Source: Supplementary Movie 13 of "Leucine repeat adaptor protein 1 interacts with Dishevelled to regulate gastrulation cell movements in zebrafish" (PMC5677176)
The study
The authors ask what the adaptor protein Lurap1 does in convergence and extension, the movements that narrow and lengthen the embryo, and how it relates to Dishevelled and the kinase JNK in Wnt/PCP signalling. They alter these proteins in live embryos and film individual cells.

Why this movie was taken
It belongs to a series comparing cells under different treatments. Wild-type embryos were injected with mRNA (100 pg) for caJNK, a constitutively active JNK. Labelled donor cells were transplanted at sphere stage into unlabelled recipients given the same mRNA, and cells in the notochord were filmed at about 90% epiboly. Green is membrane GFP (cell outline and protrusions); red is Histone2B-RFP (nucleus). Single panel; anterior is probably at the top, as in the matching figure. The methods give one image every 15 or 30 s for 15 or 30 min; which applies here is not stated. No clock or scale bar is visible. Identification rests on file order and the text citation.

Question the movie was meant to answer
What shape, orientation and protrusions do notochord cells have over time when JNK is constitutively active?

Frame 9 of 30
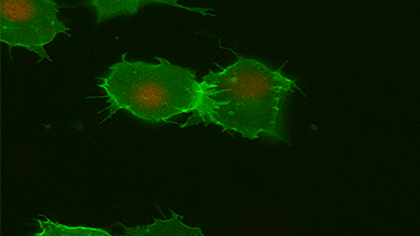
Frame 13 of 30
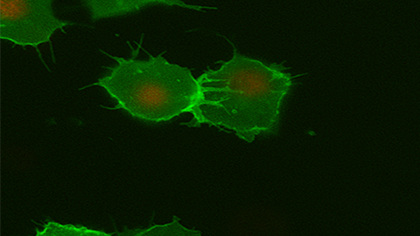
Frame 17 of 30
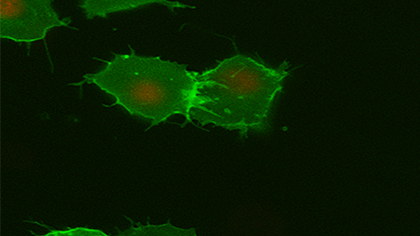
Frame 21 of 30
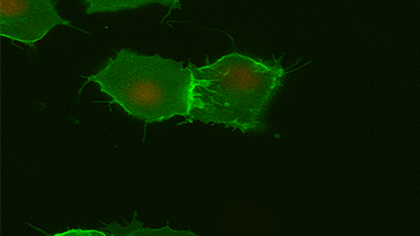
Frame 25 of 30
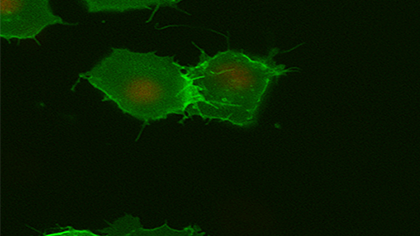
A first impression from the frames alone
The contact between mediolateral neighbours lengthens along the anteroposterior axis, as the new junction of a neighbour exchange would. Seen: the contact is a narrow neck around frames 9-12 and a longer, straighter seam from about frame 20, roughly a third longer by eye, while the nuclei approach overall. Membrane arches close small gaps at its ends (frames 8, 17, 20 and 24), as if zippering it. Known from other work: mediolateral intercalation draws mediolateral neighbours together and expands their mutual contact as anterior and posterior neighbours part. Inference: the pair may be completing an exchange without the long spindle shape usually linked to it. Earlier notes doubted productive intercalation from cell shortening alone and did not measure the contact.

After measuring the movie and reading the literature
Touching embryo cells widen their shared contact once
In the one pair that could be measured, two side-by-side zebrafish notochord cells with overactive JNK widened their shared border in the image by roughly a quarter in one short step and then stopped; whether this was a swap of neighbours cannot be tested in this movie.

The test that this idea most needs cannot be run. In a neighbour exchange, anterior and posterior cells lose each other while side-by-side cells build a new contact along the body axis. Here those neighbours are unlabelled, there is one image plane, and only one pair of cells carrying active JNK can be measured.

What is seen: in this 1 pair the contact widens. From notch to notch it averages 37.8 px in frames 9-15 and 47.4 px in frames 20-30, with webbed frames removed. All 12 mask settings rise, as does a chord aligned to the nuclei. But against the first five frames the gain is only 18% in chord and 23% along the axis. It comes as one step near frame 17, with no later growth, and the seam also turns from about 20 degrees off the axis to nearly parallel. Of four arches read as zippering, three are followed by shortening; only the anterior advance over frames 16-19 persists.

The contact was already about 40 px long in frame 1, so no birth of a junction was filmed. The nuclei separate from 97 to 105 px and then approach to 89 px, as intercalation would predict, yet most of that approach follows the step.

The explanation I favour, at about even odds, is remodelling of an existing adhesive contact. The measurements do not prove it. The left cell deepens mainly at frames 11-12, before the step, and is flat during it; the right cell narrows, so this is not simple rounding. The bright contact region lengthens without gaining area, but its sideways spread falls and then rises again, and bleaching confounds it. A shift in optical section is a serious rival: filopodia at the interface are seen face-on and the apparent areas of the two cells change in opposite directions, although sharpness is steady.

The one usable comparison, a touching pair with blocked JNK, also widens its contact by 16-21% in five frames before partly settling back. With one pair per treatment and no wild-type contact, nothing can be assigned to JNK.

The source paper uses the movie for randomised filopodia and lost elongation; its text, Figs 4, 5 and 8, Supplementary Fig. 9 and movie legend give no contact measurement. Neighbour exchange has been counted in zebrafish axial mesoderm (PMC5882663), junction growth is described in Xenopus (PMC8205493), and contact expansion without exchange is known cell mechanics (PMC3722483). Only this pair's time course is new, so the interest is low.

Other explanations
1. Growth of a new AP junction after a neighbour exchange (the first reader's idea), about 12%. The needed test, whether anterior and posterior neighbours lose contact, cannot be run because they are unlabelled.
FOR: side-by-side cells, a seam near AP, nuclei approaching from frame 5.
AGAINST: the contact was already about 40 px at frame 1, growth is one step, and most nuclear approach follows it.

2. Optical-section change across an oblique or overlapping contact, about 23%. Needs z-stacks.
FOR: filopodia at the contact are seen face-on over the right cell; apparent areas shift in opposite directions, left 4,750 to 5,150 px and right 6,480 to 5,580; the right cell has an out-of-focus lower flap.
AGAINST: sharpness is steady, nuclear edges change little, notch membranes stay crisp through the step.

3. Webs and filopodia at the notches caught by the mask, about 5% as the main cause.
FOR: they produce the frame 8, 20 and 24 peaks.
AGAINST: the step remains at all thresholds and without those frames.

4. Passive shape change or crowding by unlabelled neighbours, about 10%.
FOR: the pair drifts, and the right cell shrinks along AP.
AGAINST: no direct evidence.

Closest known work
Nearest: PMC5882663 (opened, passages), Gon4l, zebrafish. T1 exchanges counted automatically over 90 min in axial mesoderm, wild type against MZudu. Same: the tissue and the behaviour proposed. Differs: segmented neighbours rather than isolated donors, no JNK change, counts rather than one contact's length.

PMC8205493 (opened, passages), Xenopus: mediolaterally aligned junctions shorten, then new perpendicular junctions elongate; one vertex dominates the shortening. Same: the junction-growth reading. Differs: the uneven vertex motion is in shortening junctions, no caJNK.

PMC3722483 (opened, passages), review: contacts expand by zippering and lowered interfacial tension; in zebrafish progenitors adhesion tension contributes little. It explains growth without exchange. Differs: not this tissue movie, not JNK.

PMC7250581 (opened, passages): zebrafish convergence and extension polarity; no matching contact measurement found.

PMC10861091, PMC12448319 and PMC2231375: abstracts only.

Left as new: only the measured time course of one contact in one caJNK pair.

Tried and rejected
Progressive lengthening: a step at frame 17 fits better than a line and the later slope is slightly negative. Repeated zippering: 3 of 4 arch episodes are followed by shortening. Growth of the bright overlap area: looked for, not found. Cell rounding as the direct trigger: weakened, because the left cell deepens at frames 11-12, before the step, and the right cell narrows. Mask choice as the cause: rejected. Movies 7, 8, 12 and 17: unusable as contact controls. The dnJNK pair shows the method registers change, and that contacts also vary there. A search for Weng et al. on crawling and junction contraction did not return it.

